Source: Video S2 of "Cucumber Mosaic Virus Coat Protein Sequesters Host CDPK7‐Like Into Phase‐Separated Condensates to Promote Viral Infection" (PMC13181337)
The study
The authors look for proteins of the plant Nicotiana benthamiana that associate with the CMV coat protein (CP), and test what one of them, the calcium-dependent protein kinase CDPK7-like, does during infection.

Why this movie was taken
It is part of the live imaging of leaf cells transiently made to express two fusion proteins, cYFP-CMV CP and nYFP-CDPK7-like, 60 h after infiltration with Agrobacterium. Each carries half of YFP (bimolecular fluorescence complementation), so fluorescence (green) reports where the two halves have come together; neither half is expected to fluoresce alone. No virus infection or drug treatment is mentioned for this movie. Single-panel confocal time-lapse, 120 frames; the printed clock runs from 0 to about 4 min 59 s, so about 2.5 s per frame if evenly spaced. Scale bar 50 µm. No cell structures are labelled.

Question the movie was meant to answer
How do the fluorescent structures behave over about 5 min, in position, shape, size and number, and in relation to one another?

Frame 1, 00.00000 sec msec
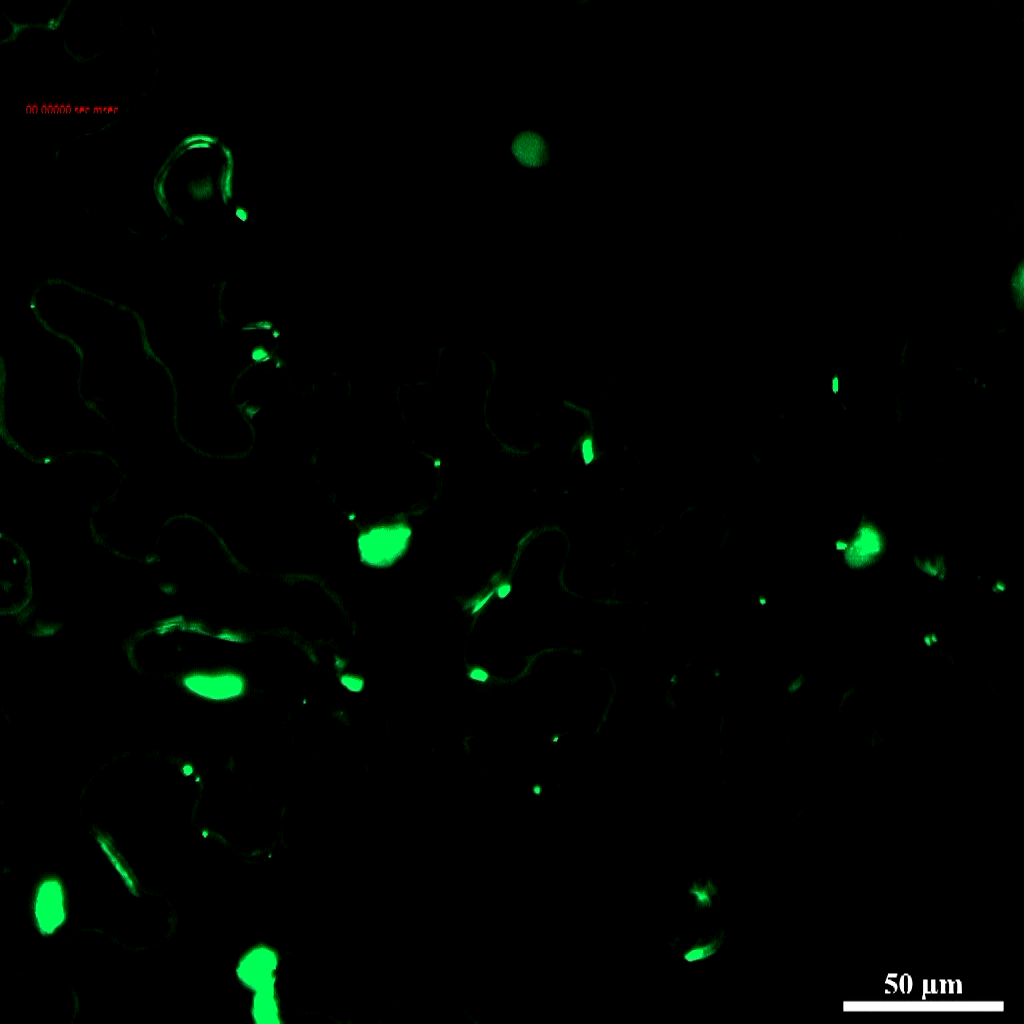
These are epidermal pavement cells of an *N. benthamiana* leaf, whose interlocking lobes are traced in places by a faint signal along their margins. In such cells a large vacuole normally presses the cytoplasm into a thin layer crossed by strands, where actin and myosin carry organelles and other cargo. CMV CP packages viral RNA and supports viral movement; CDPKs couple calcium binding to phosphorylation of their targets. Here the plant makes both fusion proteins without reported infection, and YFP forms where CP and CDPK7-like come close enough for its halves to join. That pairing is largely irreversible in BiFC (PMC11274695), so the signal can report where complexes sit and travel, but poorly reports their dissociation.

At the start, the complexes are already concentrated unevenly: puncta of about 1–3 µm and larger compact bodies lie mostly along cell margins. Three saturated masses are 17–19 µm long, and a fourth, necked one runs for at least 27 µm to the field edge. The dimmer, smooth round body about 11 µm across is probably a nucleus; the largest masses could be nuclei, pooled cytoplasm, protein aggregates or condensates, since no marker identifies them. Expression also seems to vary between cells. The movie will test whether these bodies are anchored or carried by streaming, and whether they fuse, split or change shape.

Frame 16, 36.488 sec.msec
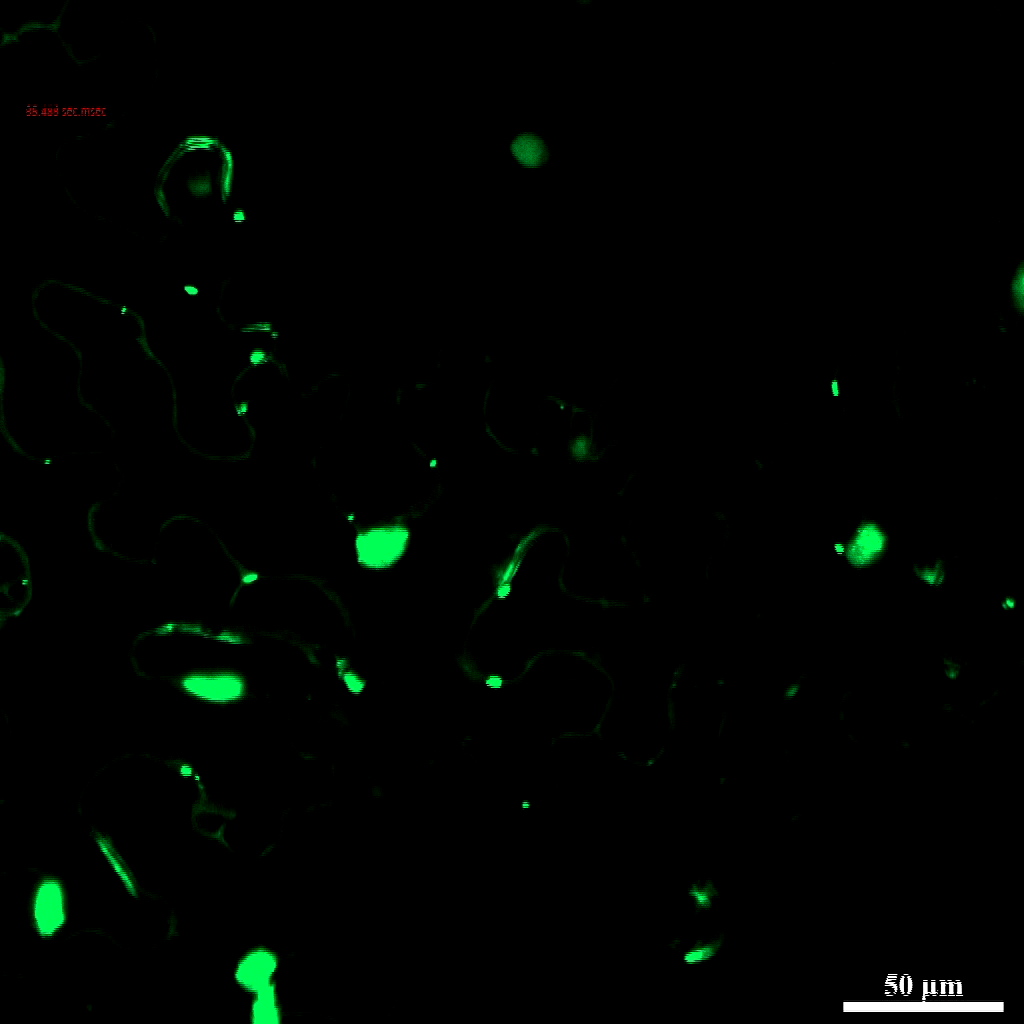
Two moving CP–CDPK7-like bodies meet and become one, the first fusion candidate. A dim patch, probably below the focal plane at first, covers about 20 µm in 15 s. An elongated body meanwhile slides down a pavement-cell lobe toward it. They touch, and by about 15 s a single compact body lies there; it then creeps along the margin, still single at the end of the interval. Its signal about equals the two partners' combined signal just before, which favours true merging over one partner leaving focus, although saturation limits that comparison.

Another marginal body advances about 5 µm, mostly in one short burst. Such stop-and-go movement fits actin–myosin streaming, though nothing here tests the motor. In other work on these cells, inert inclusion bodies also ride cytosol flow, at about 1 µm/s on average (PMC4591342).

Beside a stationary body, strand-like signal shifts from one side to the other, suggesting that cytoplasm is rearranging around an anchored structure. The largest masses barely move, whether because they are nuclei, tethered or simply bulky. One elongated body fades to a dim disc and a new one appears near a margin; both probably changed depth, since BiFC complexes rarely dissociate. No splitting is clear yet.

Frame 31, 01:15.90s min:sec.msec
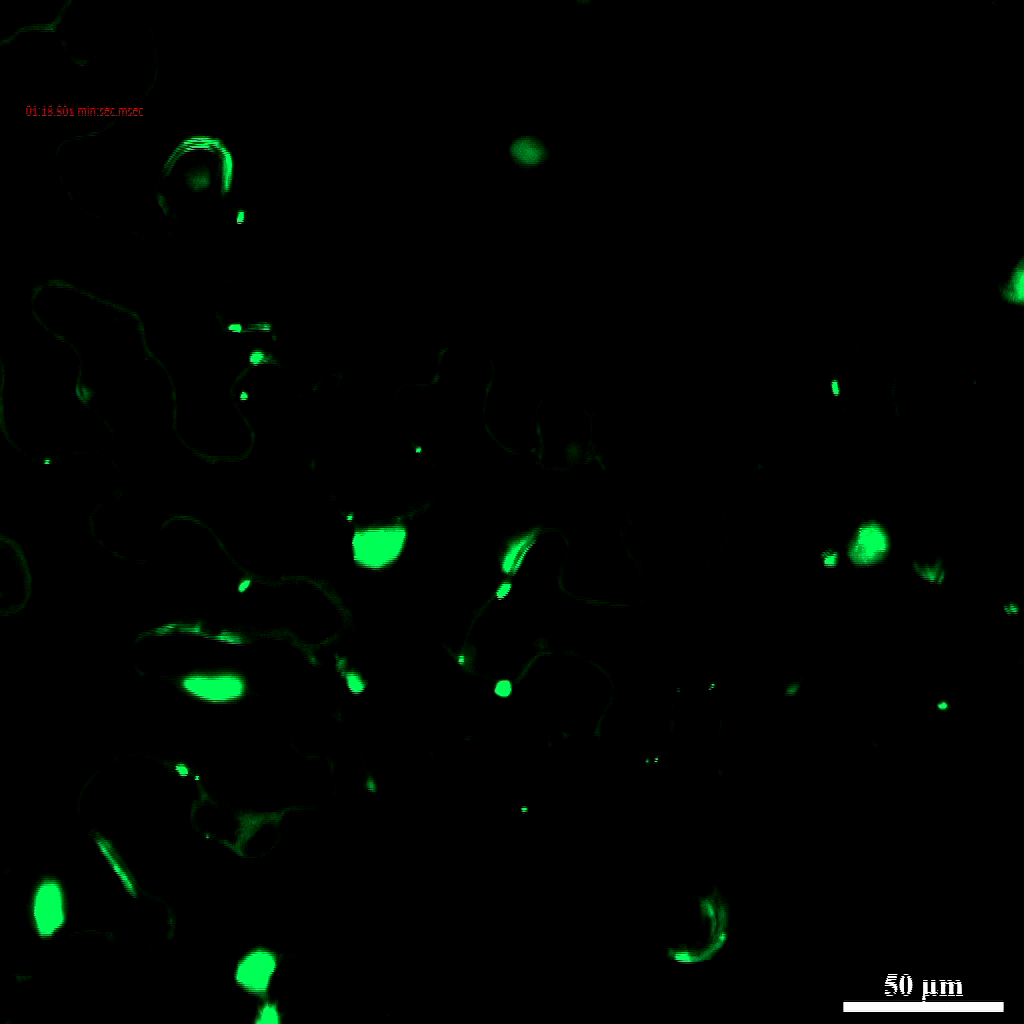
Cytoplasmic streaming keeps redistributing the CP–CDPK7-like bodies in bursts, with halts beside other structures. One punctum travels about 18 µm within the first 15 s, then parks next to a strand-like patch and stays distinct for the rest of the interval, so close contact here does not lead to prompt fusion. Puncta also pass through the cytoplasmic network near the lower left at perhaps 2–3 µm/s, if they are the same ones throughout; after they leave, the network fills into a broader sheet.

The marginal body formed by the earlier merger dims and then brightens again almost in place, supporting out-of-focus drift rather than complex loss. It stays single, now for about a minute, so that joining outlasts a brief contact. Another marginal body slides about 3–4 µm and rounds up, while a small body moves away from a large mass.

Two patches become joined by a crescent within several seconds, probably cytoplasm flowing between them or entering focus. One large mass thins steadily at its neck until only a faint bridge is left, a possible start of separation. The other large masses stay put.

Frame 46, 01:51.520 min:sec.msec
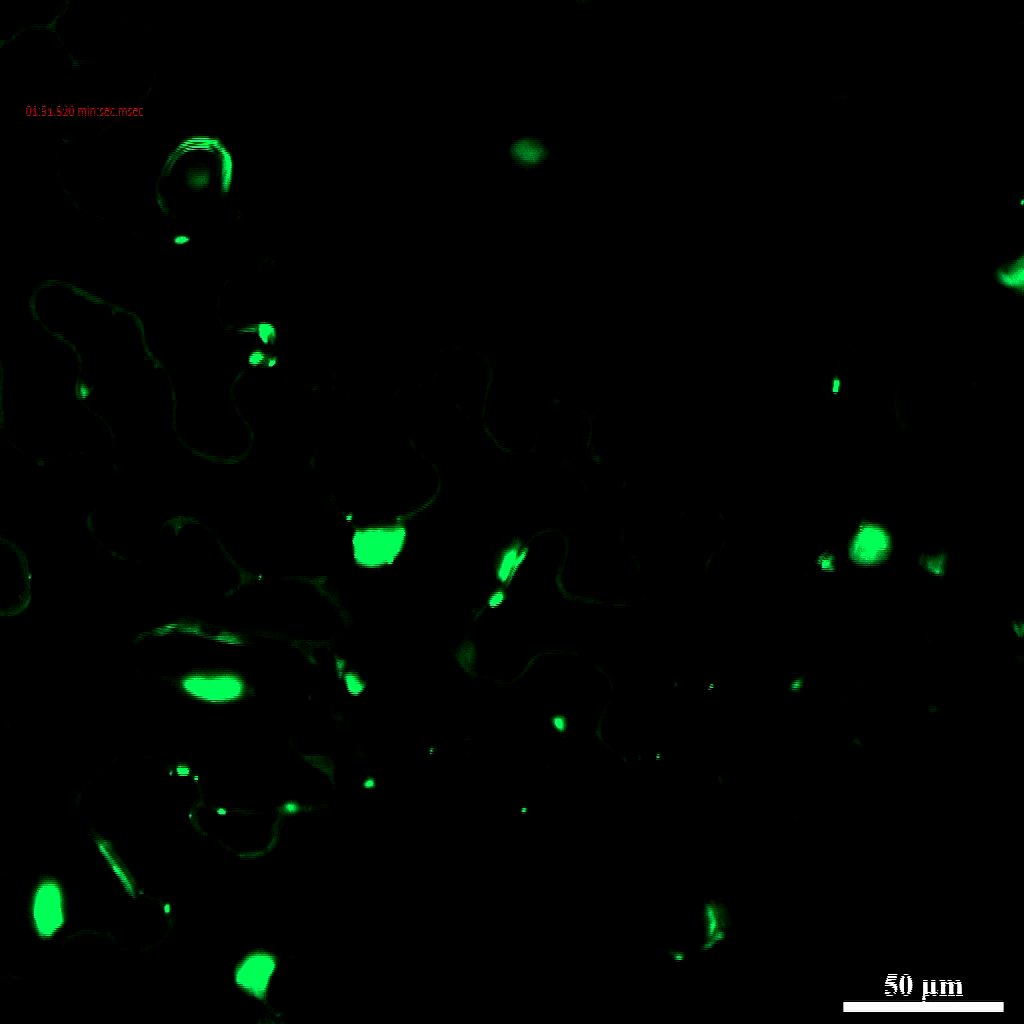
The bulk cytoplasm seems able to deform, carry and divide even the larger CP–CDPK7-like bodies. The necked mass pinches through at about 1:20. Both pieces stay in view for some 25 s, joined at most by a faint thread, before the lower one shrinks away toward the field edge. That is a good fission candidate, although the thread may mean that a pocket of labelled cytoplasm was drawn out.

One compact marginal body sprouts lobes, smears and dims as it travels, then reappears bright and rounded about 20 µm away. If it is one body throughout, it is pliable, or is a pocket of labelled cytoplasm, rather than a rigid aggregate. The body formed by the early merger leaves its margin still in one piece. A punctum near the ring-like structure barely moves for some 30 s, then apparently jumps about 18 µm in the last few seconds (over 3 µm/s), again fitting intermittent transport.

In the upper-left cluster, the parked body slides about 10 µm along its strand and swells. A small punctum meanwhile moves about 13 µm and lodges beside the lower body, staying distinct.

The earlier crescent has already broken, so that joining was transient. The lower-left sheet thins to a rim with two bright bodies along it. Other large masses hold position.

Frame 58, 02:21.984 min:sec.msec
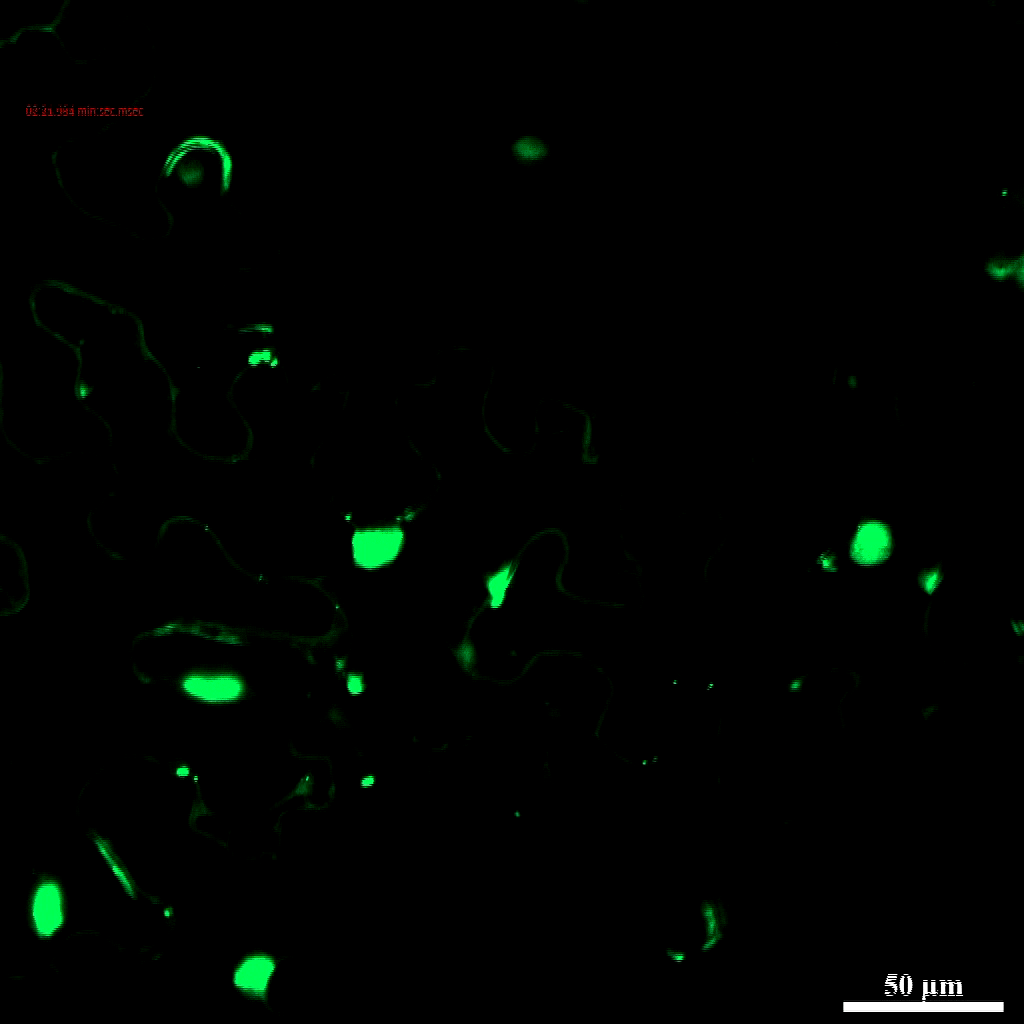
CP–CDPK7-like bodies now come together in two more places. In the upper-left cluster, the body beside the strand slides about 7 µm to the lower bodies over roughly 10–15 s. It becomes one bilobed structure with its neighbour and stays so for the remaining 15 s, while the strand and the small side body that arrived earlier remain distinct. Near the centre, the elongated body and its oval partner draw closer, then form one continuous mass in the last few seconds. Both fit pliable, labelled cytoplasm or soft condensates being pushed together by streaming, but neither has rounded up. Tight contact or overlap in depth therefore remains possible, and the central joining is too recent to call lasting.

The large round mass hardly moves but covers about a quarter more area and becomes more even, so it is gaining complexes or rising into the focal plane. Elsewhere, the punctum below the ring and a marginal body vanish within about 10 s, probably leaving the focal plane. The lower-left rim breaks into patches as cytoplasm redistributes. A small body beside the round mass sharpens and shifts about 5 µm, while the other large masses stay anchored.

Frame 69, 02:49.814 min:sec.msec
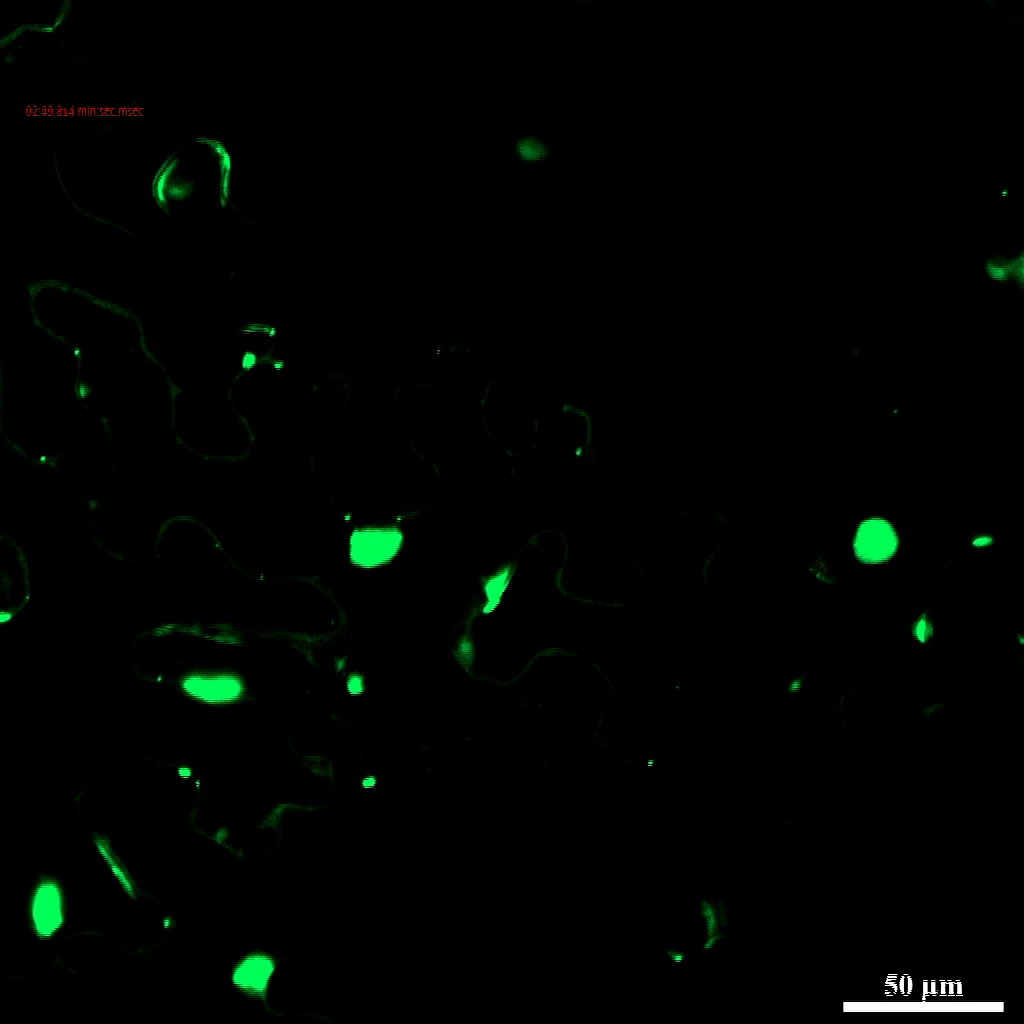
One of the two joined CP–CDPK7-like structures now rounds up as a fused body would. In the upper-left cluster, the bilobed body holds for the first 15–20 s, then draws together into one compact oval, its length falling from about twice its width to 1.3 times. The small side punctum, distinct throughout, is left about 9 µm away as that oval recoils from it. This rounding makes true coalescence more likely, but the oval is smaller in area than the bilobed body was, so part of one lobe may have left the focal plane. A bright spot also appears at the end of the neighbouring strand. The central pair stays continuous but elongated, so it may be fused, tightly apposed or held in a shared cytoplasmic strand.

Transport again comes in bursts: the body beside the large round mass creeps at first, then travels most of its roughly 15 µm at about 1 µm/s while becoming spindle-shaped. The round mass itself expands by a further fifth and becomes smooth. Another compact body appears nearby in the last few seconds, and puncta turn up along pavement-cell margins, most likely by transport or by entering focus. The arc at upper left opens into two arms as its dim inner body shifts about 7 µm, suggesting cytoplasm moving around it. The other large masses remain anchored.

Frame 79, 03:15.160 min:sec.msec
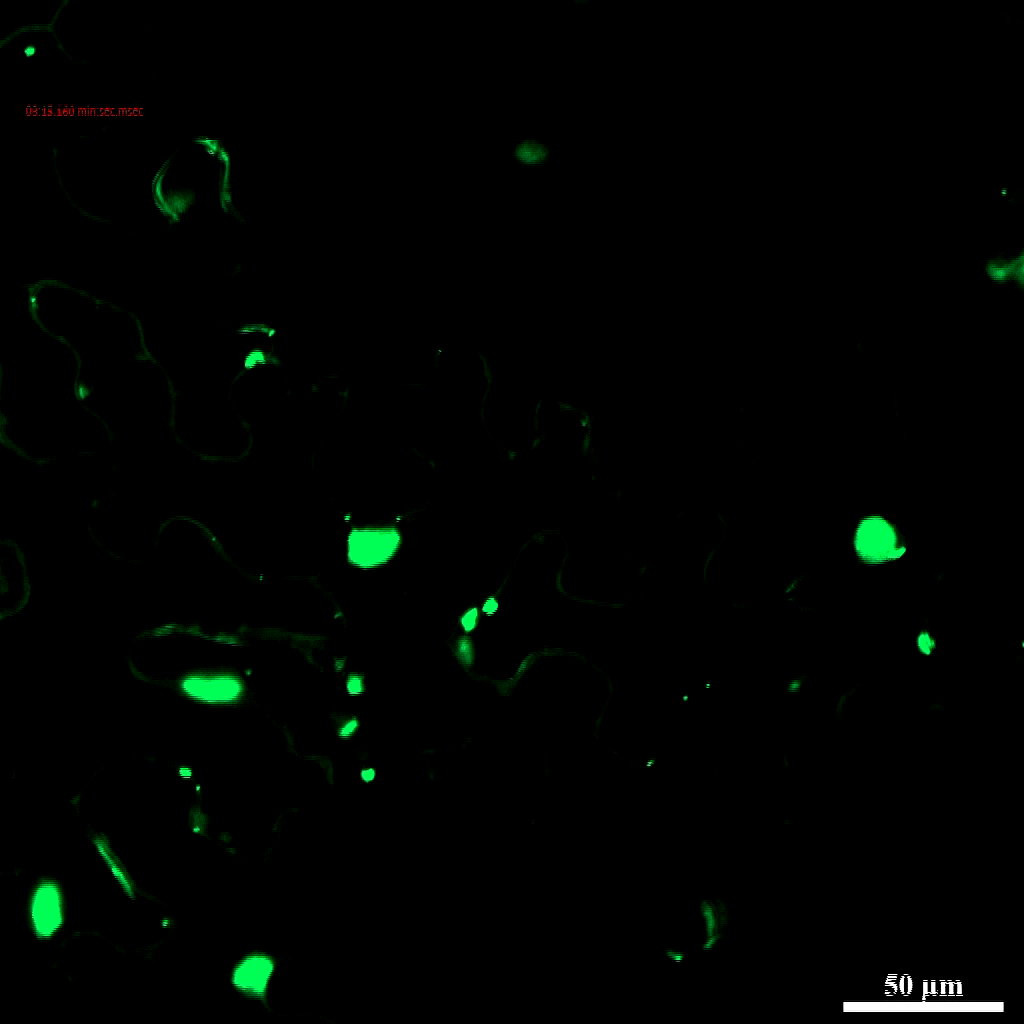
Streaming pulls apart one of the joined CP–CDPK7-like masses while the other holds. The central pair contracts into a compact mass over about 15 s, becomes bilobed and then splits into two bodies. The two pieces together cover nearly the area of the mass just before, so it divided in the focal plane rather than losing one half to defocus. Fission of a soft body, or release of two bodies held together in a shared pocket of cytoplasm, would both fit. In the upper-left cluster, the compact oval lengthens into a curved body as the side punctum dims and vanishes, either joining it or leaving focus.

Transport can be fast before it stops. A dim patch apparently leaves the area beside the spindle-shaped patch, crosses roughly 40 µm at about 5 µm/s, then halts between two marginal bodies and sharpens into a compact one. Another body covers about 22 µm in the first 8 s, reaches the large round mass and stays against its flank for the last 15 s, without visibly blending into it. The large masses remain anchored, perhaps acting as obstacles or docking sites.

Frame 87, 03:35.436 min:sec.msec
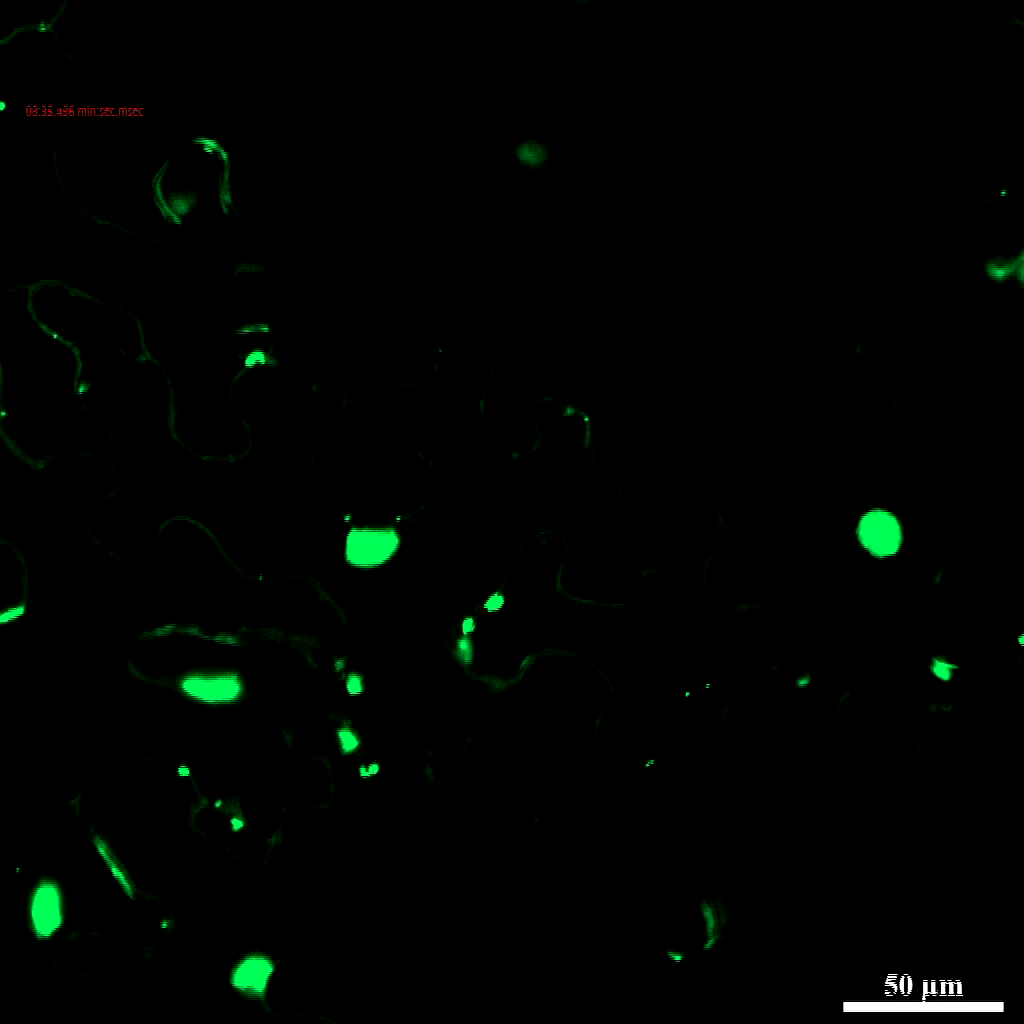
Long-range transport now delivers one CP–CDPK7-like body from the central pair to another group. The lower member of that pair swells against the dim patch beneath it, then a body pulls away and leaves a smaller one behind. Their two areas add up to about that of the swollen body, so it either divided or held two bodies pressed together. The departing body starts slowly, then speeds up to perhaps 6 µm/s, covering about 45 µm in 10 s. This fits cytoplasmic streaming, probably along actin strands. It meets a marginal body, and within seconds a single, larger compact body sits there, with about their combined area. This is a new fusion candidate, though only just formed.

The body docked on the large round mass shrinks to a bump and vanishes, leaving a smooth outline. It may have been absorbed or have slipped behind, so the earlier impression that it stayed distinct no longer holds. The round mass itself now creeps about 2.5 µm, so it is not fixed. A nearby marginal body creeps, then moves about 7 µm late on while smearing out. The other large masses remain anchored.

